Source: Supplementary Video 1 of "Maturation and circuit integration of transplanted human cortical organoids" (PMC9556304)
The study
The authors grow cortical organoids from human induced pluripotent stem cells, transplant them intact into the primary somatosensory cortex of newborn (3-7 day old) athymic rats, and examine the development, connections and activity of the human cells in the host brain.

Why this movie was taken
It is part of the description of activity in the graft without applied stimulation. The human stem cells were made to express the calcium sensor GCaMP6s (lentivirus, EF1a promoter) before organoids were made; host rat cells do not carry it. Shown in greyscale, brighter when calcium rises. Two-photon imaging (920 nm, 16x objective, 1.4x zoom) through a cranial window in a head-fixed, isoflurane-anaesthetised rat, more than 140 days after transplantation. One panel, a single z-plane. Methods give 7.5 frames per second with 8x frame averaging; the effective interval in this file is unsure. A label reads "4x speed". No clock or scale bar is visible in the frames supplied.

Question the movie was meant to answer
Without applied stimulation, does calcium in the transplanted human cells change, and if so, in which cells and with what timing?

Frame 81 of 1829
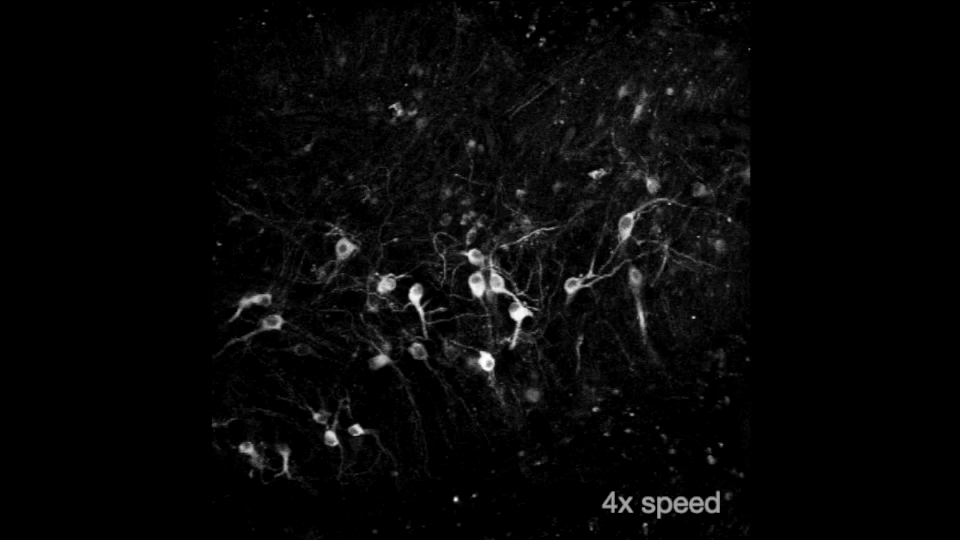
The graft is a patch of human cortical neurons living inside rat somatosensory cortex, supplied by the host's blood and potentially wired to host neurons. Only the human cells carry GCaMP6s, so host neurons, glia and vessels among them go unseen. When a neuron fires, voltage-gated channels admit calcium, with synaptic receptors and internal stores able to add more; pumps and exchangers then clear it. GCaMP6s typically brightens within a few hundred milliseconds of firing and fades over a second or more, so it reports bursts better than single spikes. With no stimulus applied, the movie asks whether these neurons are driven by their own excitability, by each other or by host input, under isoflurane, which generally dampens cortical activity and can make it burst together.

The human cells have matured into neurons: rounded or pyramid-like bodies send out thick, tapering dendrites, several roughly parallel, through a mesh of finer processes. Many nuclei remain darker than the surrounding cytoplasm, as expected for nucleus-excluded GCaMP and often taken as a sign of healthy expression. Some central neurons are much brighter than their neighbours, but one frame cannot separate raised calcium from greater sensor expression or better focus; later changes within each cell will.

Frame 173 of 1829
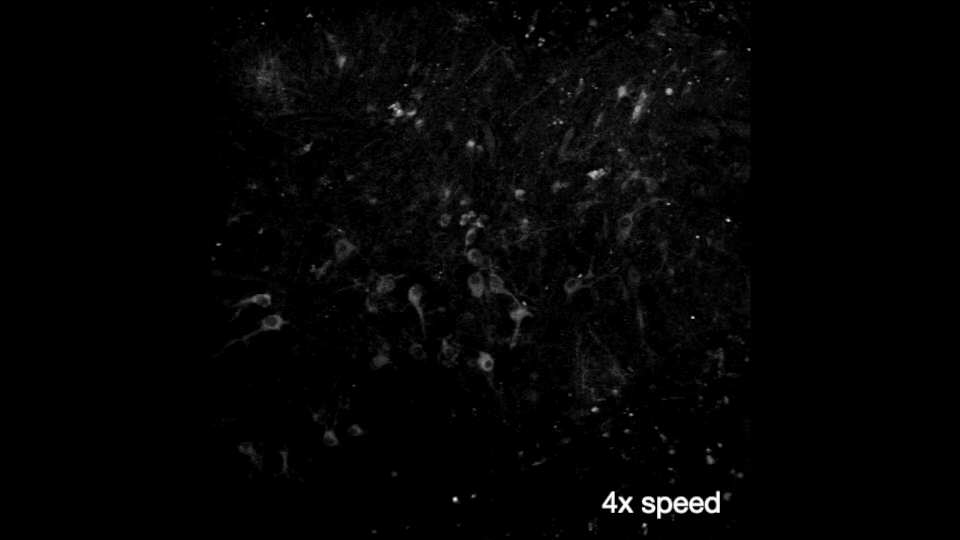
Much of this human network was caught in a shared burst at frame 81 and has since cleared its calcium. The central, lower and right-hand neurons dim together while holding their positions, and neighbouring structures stay steady, so raised calcium, not expression or focus, explains most of their earlier brightness. By frame 96 the dendrites have nearly vanished while many somata still glow, and those fade by about frame 127. Thin processes probably clear calcium faster because they have more membrane per volume, though they also hold less sensor.

Not every cell follows this rhythm: two neurons at the left edge begin to brighten again at about frames 105–113, while the rest are still draining, and hold a modest level until 173. Two diffuse, bushy patches, one waning as the other appears, may be astrocytes with slower signals, though fine neuronal processes could look similar.

At frame 173 many burst participants rise slightly together, with processes faintly returning. Recurrent synapses or common host input could recruit them; these images cannot separate the two.

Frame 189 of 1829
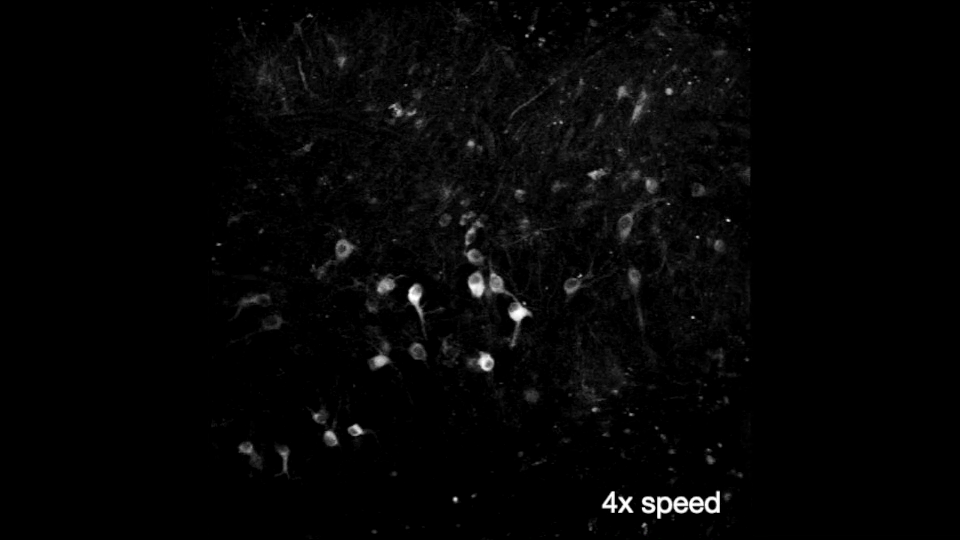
The human network fires a second shared burst, and the faint rise at frame 173 was probably its onset. Within three frames, calcium jumps in the central, lower and right-hand neurons and along their dendrites, too nearly together to show who leads. The earlier burst's participants return, suggesting a stable group repeatedly recruited by recurrent synapses or common input rather than chance coincidence of independent cells.

Dendrites are already near their maximum at frame 176, while several somata brighten further until about 181. By 189 the fine branches have largely cleared but the somata still glow, repeating the earlier order and fitting faster calcium turnover in thin processes. Somata barely visible at rest on the right also emerge.

The two left-edge neurons, already active beforehand, still brighten two- to threefold with the burst, so they belong to the group. They also clear first: by 189 they are back near or below their earlier level while central somata remain bright. A spindle-shaped neuron at the top of the central column does the opposite, starting to brighten at 189 as its neighbours fade. A few thin processes in the upper graft become clearer as the main burst wanes, probably reflecting separate or delayed activity.

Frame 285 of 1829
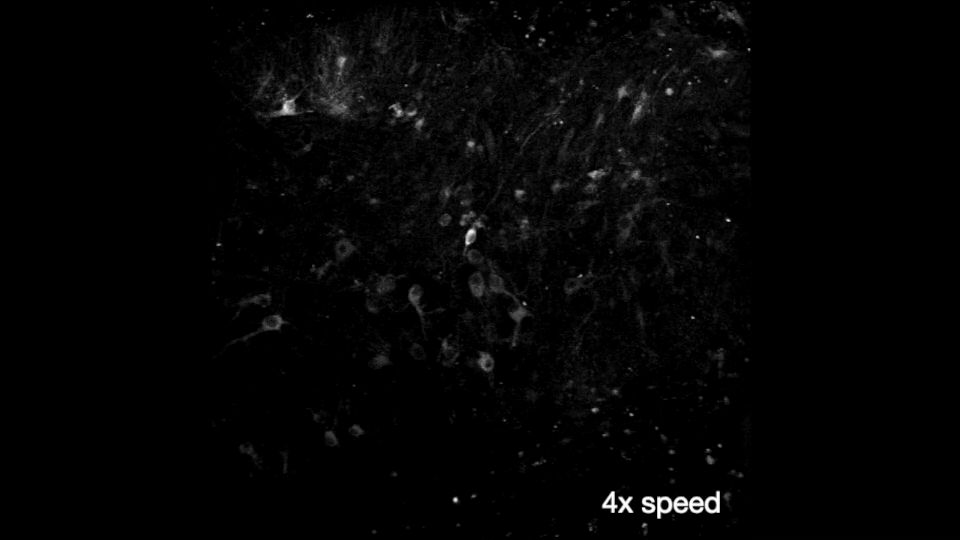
The shared-burst group has fired a third, smaller time, while one neuron and several bushy cells follow timing of their own. The burst neurons clear the second event by frame 205, then light up together at 237, with only some dendrites showing, and are dim again by 253. Their calcium rise is about half that of the second burst, so the whole group can be recruited at reduced strength. The interval, about 56 frames against 96 before, shows that recruitment is not strictly regular. A slight return at 285 may be another onset.

The central spindle-shaped neuron, barely involved in the second burst's peak, turns on at frames 189–197 as that burst fades. It stays intensely bright with its long process until 269, before, during and after the third burst, and is fading by 285, the process first. Repeated firing or a prolonged depolarisation could sustain its calcium.

In the upper left, one bushy patch glows around 205–221, then another cell body rises gradually from about 250, joined by a fan of fine processes. This slow spread strengthens the astrocyte reading; EF1a is not neuron-specific, so human glia could carry GCaMP.

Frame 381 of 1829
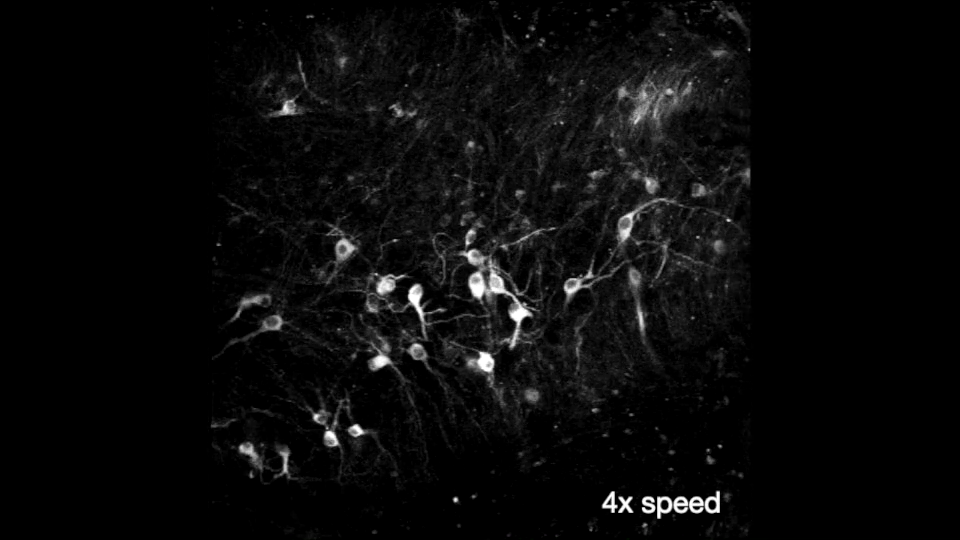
The shared-burst group fires twice more, separated by a long quiet stretch. By frame 301 somata glow while most dendrites are already dim, placing that event, the fourth, late in its course; it peaked near 293 at full size after the weak third burst. The cells are near rest by 325, stay low through 365, then light up with their dendritic trees at 381, probably early in the fifth burst. Much the same neurons return each time, as expected if one connected group, or one input to it, must recover between discharges. Lasting inhibition, synaptic depression or slow potassium currents could set that pause.

The central spindle-shaped neuron climbs again with the fourth burst, interrupting its decline, then drains slowly with its long process until about 360 and rises with the fifth. It is therefore a group member whose long discharge was an extra event of its own. The lower left-edge neuron again dims after a burst and recovers before the next.

In the upper right, a bushy fan builds from 301 to 333 and spreads outward while burst neurons are silent. That slow spread suggests astrocyte-like signalling with separate timing, though fine neuronal processes remain possible.

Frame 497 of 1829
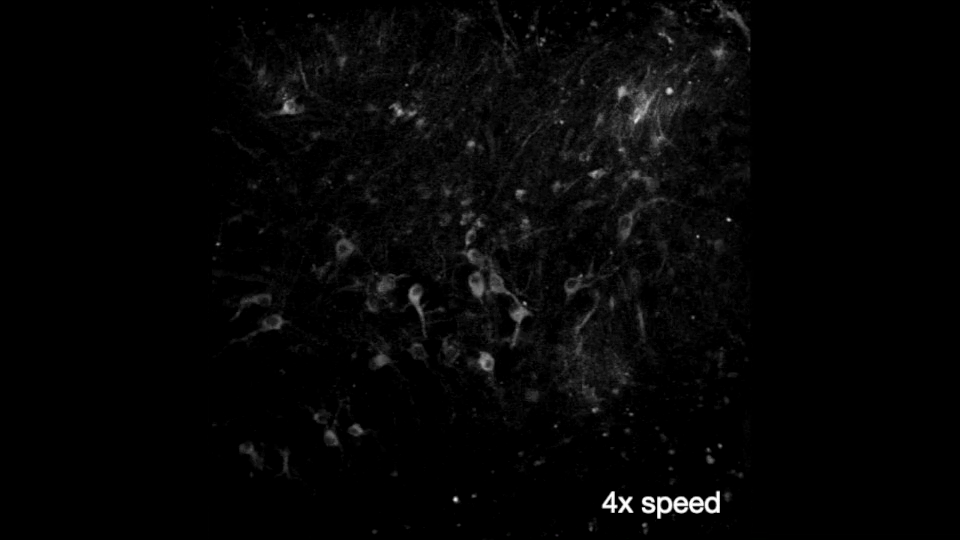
The shared-burst group clears its fifth discharge and fires a sixth. Dendrites have almost vanished by frame 400, with somata still glowing; the cells sink further through 439, then the same neurons and their dendritic trees peak near 453. This sixth burst matches the fifth in somatic and dendritic brightness; by 458 thin processes have already begun clearing, so fewer branches are lit. Such repeatability suggests a nearly all-or-none network event that spreads through the same cells once triggered. Somata are dim by 478, but at 497 the group rises modestly together, including the right-hand neuron's arching dendrite, perhaps at another onset.

The two left-edge neurons now keep closer time with the group: they stay dim through 439 rather than recovering early, suggesting their coupling varies.

Bushy cells keep their own schedule. One in the upper left extends a curved fan by 420, surrounded by a diffuse halo that is strongest near 430 and wanes by 441. Below the right-hand neurons, a bushy patch and thick process strengthen and persist through the burst. Such slow, spreading signals still fit human astrocytes, though no cell-type marker confirms this.

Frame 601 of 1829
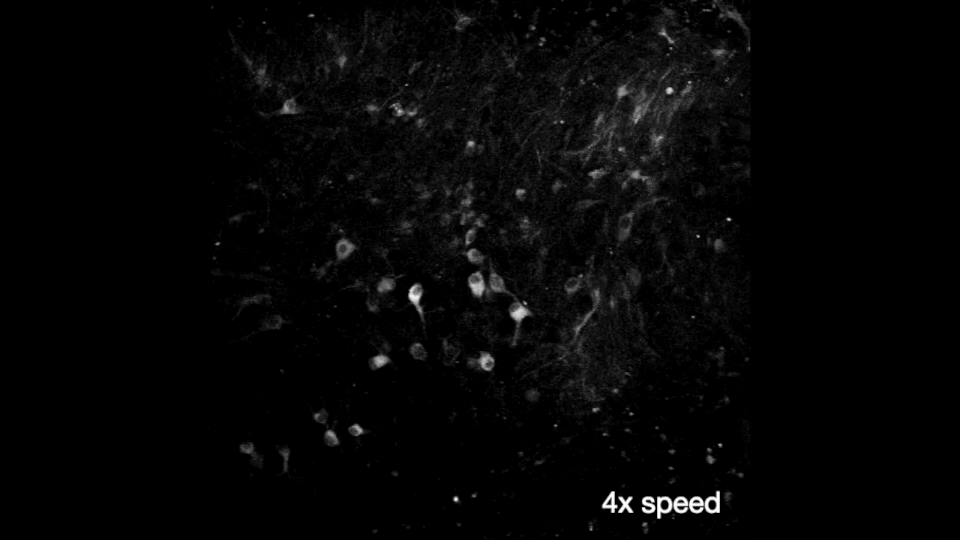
The shared-burst group fires a seventh and then an eighth time, and the modest rise at frame 497 was probably the start of the seventh. By 514 the central and lower somata are bright but their fine dendrites are dark, the late phase seen before. They rest from 532 through 566, then somata and whole dendritic trees are bright at 584. By 601 the branches have cleared while the somata still glow. Repeated recruitment after uneven pauses fits a network that must recover between discharges, or an irregular shared input.

The left-edge neurons join at 584 but are dim by 601, ahead of the central somata. They may fire more briefly or clear calcium faster. The lower one had partly recovered by 549, returning to its earlier habit.

The bushy patch below the right-hand neurons and its thick process outlast both bursts. By 601 it shows curved fibres, while another fan extends in the upper right. This slow, separate timing still suggests astrocytes.

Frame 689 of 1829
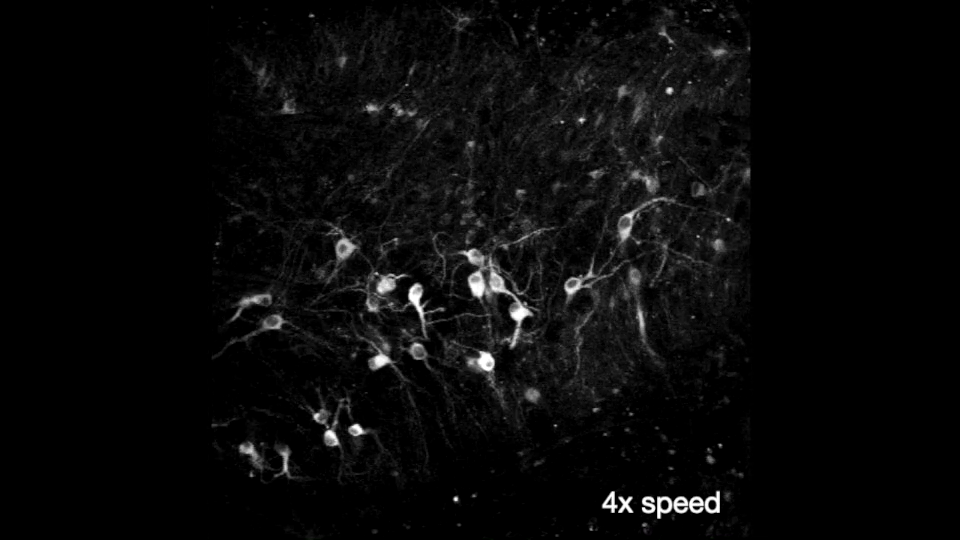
The human network clears its eighth discharge, rests, and then fires a ninth. Calcium drains from the central and lower somata over frames 601–630 and stays near baseline through 674, with no group-wide ramp, so onset falls at about 681–685. The peak-to-peak gap, about 100 frames, is the longest so far, yet the burst at 689 lights the same somata and dendritic trees, from the left-edge cells to the right-hand neurons, no more strongly than bursts that followed gaps near 50. The longer rest therefore bought no visibly broader recruitment, although the brightest somata are close to display saturation.

The lower left-edge neuron again recovers slightly before the rest, by 660–674.

The bushy patch below the right-hand neurons stays active throughout the silence. Its thick process flickers on a cycle of its own, dim near 661, brightest at 674–677 and already fading when the burst starts, so its weakness at 689 is probably coincidence. Activity that needs no ongoing group bursting is consistent with astrocyte signalling, though a separately active neurite could also flicker this way.

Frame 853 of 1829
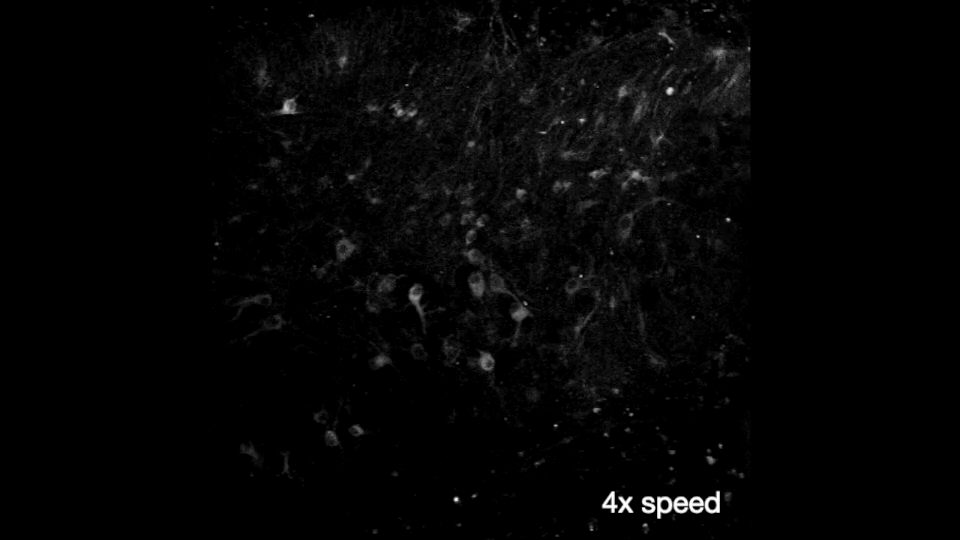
The human network discharges at least twice more, and its bursts still come at uneven intervals. The ninth burst has cleared by frame 716 and the cells sink further by 744. At 771 the central and lower somata glow with their fine dendrites already dark, the late phase of a tenth event that peaked near 757. They are dim again at 798, then at 826 most of the group is bright with a few branches still lit, just after the peak of an eleventh. Somata are nearly drained by 849, and a slight shared rise with faint branches at 853 probably marks another onset. The same cells return each time, so the recruited group is stable even though its pauses vary.

The thick process below the right-hand neurons brightens and dims every 20–40 frames, sometimes falling in the silence and sometimes holding steady as a burst begins, so bursts do not clearly inhibit it. The bushy patch around it fades slowly over the whole interval. Separately, an upper-left cell brightens between about 809 and 826, and branching processes stand out at the graft's top while the group is dim, so some activity remains independent.

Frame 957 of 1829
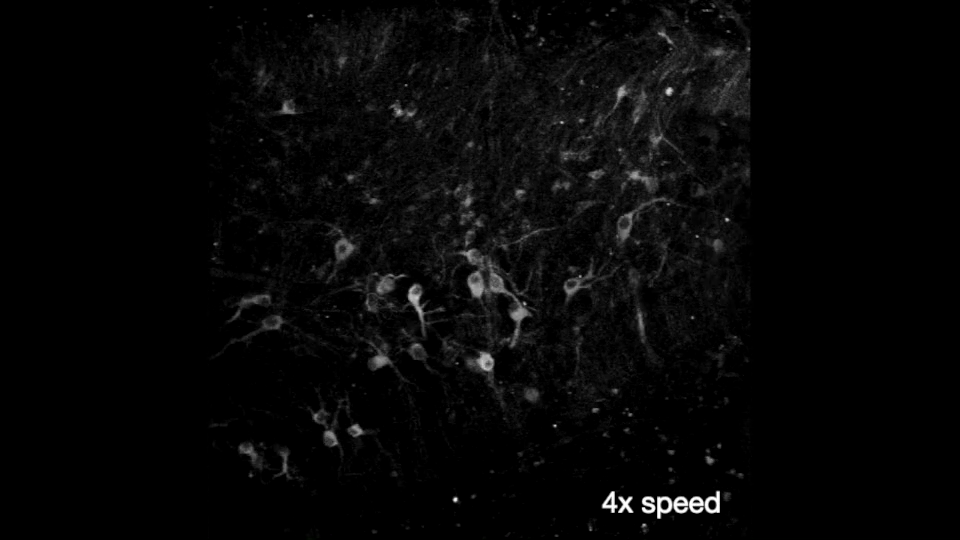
The human network discharges twice more and begins a third event, at peak-to-peak intervals of 40, 60 and about 40 frames. By frame 870 the central and lower-left somata are intensely bright while most fine dendrites are dark, the late phase of a twelfth event that peaked near 861. The cells sink through 888 and 905, brighten together at 922 to only about half the usual level with few branches lit, dim again by 940, and fire once more by 957. The weak thirteenth event resembles the third: the whole group takes part, but each cell probably fires less. At 957 calcium is already filling long branches from the left-edge cells to the right-hand neuron's arching dendrite, so neither a small burst nor a brief rest prevents broad recruitment. Stronger shared drive, lighter anaesthesia or greater network excitability could quicken the rhythm; the frames do not distinguish them.

The thick process below the right-hand neurons grows clearer at 870, late in a burst, and then fades by 905. In the upper left, a curved process emerges at 888–905 while the group is quiet, another separately timed signal.

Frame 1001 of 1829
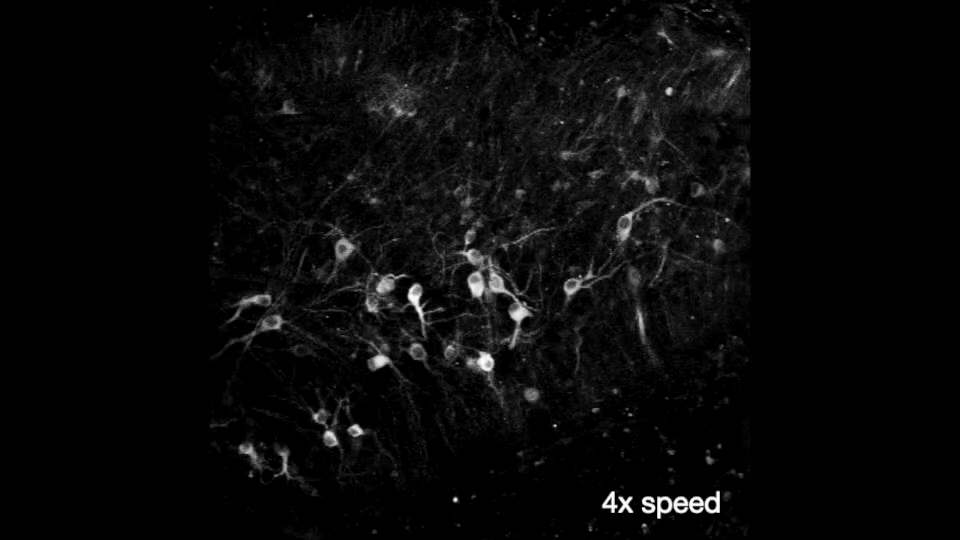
The human network completes its fourteenth shared burst and starts a fifteenth, keeping the quicker rhythm. Frame 957 caught the fourteenth on its rise: somatic calcium peaks nearer 964, fine branches are dark by 972, and the somata then drain slowly through 994. By 1001 somata and dendrites are bright again across the group, so most of the rise takes about seven frames while the decay takes about thirty.

Clearance differs between cells. Left-edge and right-hand neurons are nearly dark at 972 while central somata still glow, probably because they fire more briefly or take up less calcium. The latest burst also reveals a soma left of the brightest lower central neuron that was barely visible at 964, so membership varies slightly around a stable core.

The straight descending process below the right-hand neurons rises and falls with both bursts, marking it as a participating neuron's dendrite, distinct from the bushy patch nearby. In the upper left, a bushy halo appears faintly at about 961, during the fourteenth burst, stays lit through the silence, and grows steeply from about 990 to 1001. Its slow, stepwise growth fits astrocyte-like signalling, although a first step during a burst leaves room for a neuronal trigger.

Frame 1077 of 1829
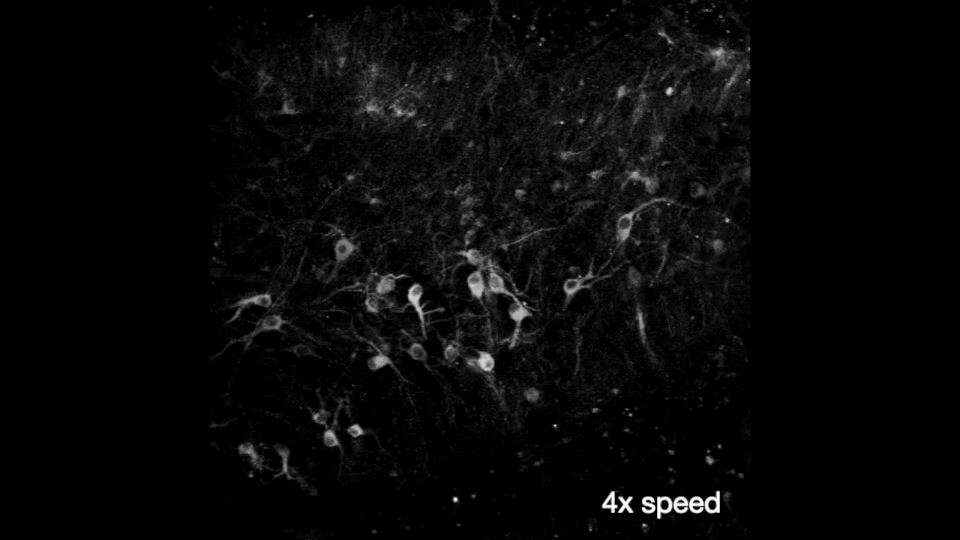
The human network finishes its fifteenth shared burst, rests, and fires a sixteenth, but the quicker rhythm breaks. Fine dendrites are dark by frame 1014 while central somata still glow; the somata fall steeply by 1026 and stay low through 1064, with no group-wide ramp. Cells and dendrites are bright again at 1077, after a gap of about 76 frames, well above the 40–44 frames separating the previous two pairs. The brief acceleration was therefore not a lasting change of state. Somata are no brighter after this longer rest than at 1001, though this burst may still be rising.

Membership again varies: the spindle-shaped neuron at the top of the central column, the one that stayed lit earlier, joins the fifteenth burst strongly, peaking near 1005 and still bright at 1014, yet is only modestly raised at 1077. The lower left-edge neuron does not recover early this time.

During the silence, the upper-left bushy halo persists and gains a neighbouring bright spot, while a star-shaped cell above the right-hand neurons and a bushy patch farther up strengthen. These sustained signals continue without group bursting, again fitting probable astrocytes.

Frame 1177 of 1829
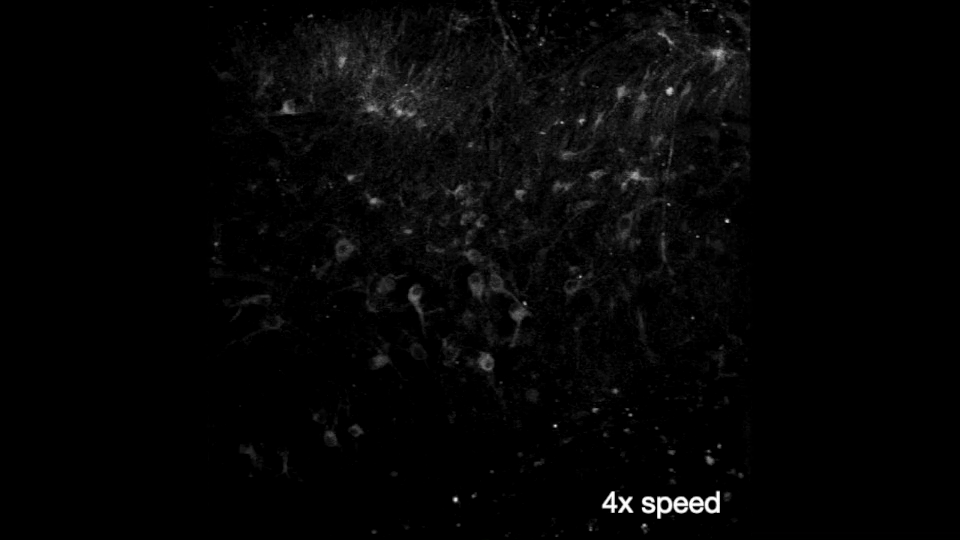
The human network completes its sixteenth shared burst, then fires a smaller seventeenth. Frame 1077 caught the sixteenth before its somatic peak near 1081, and at 1094 the drop-shaped neuron left of the central column, with a thick descending process, is brighter than at 1077 while fine dendrites have cleared, so 1077 understated what followed the longer rest. The cells are near baseline by 1110. At 1127 much of the same group returns with some dendrites lit, but somatic calcium reaches only about half the sixteenth burst's level and is nearly gone by 1144. It is the third such half-sized event, after those at 237 and 922, and all three followed gaps of 52–60 frames that elsewhere preceded full bursts. Fewer spikes per cell are likely; incomplete recovery or weaker shared drive could be the reason. A slight shared rise at 1177 may be another onset.

In the upper left, the bushy halo spreads into a broad fan by 1110 and lingers through the quiet frames. In the upper right, a long thin process emerges from 1127 and its signal reaches farther down by 1160–1177, after the burst has faded. It could be a glial fibre or a separately active neurite.

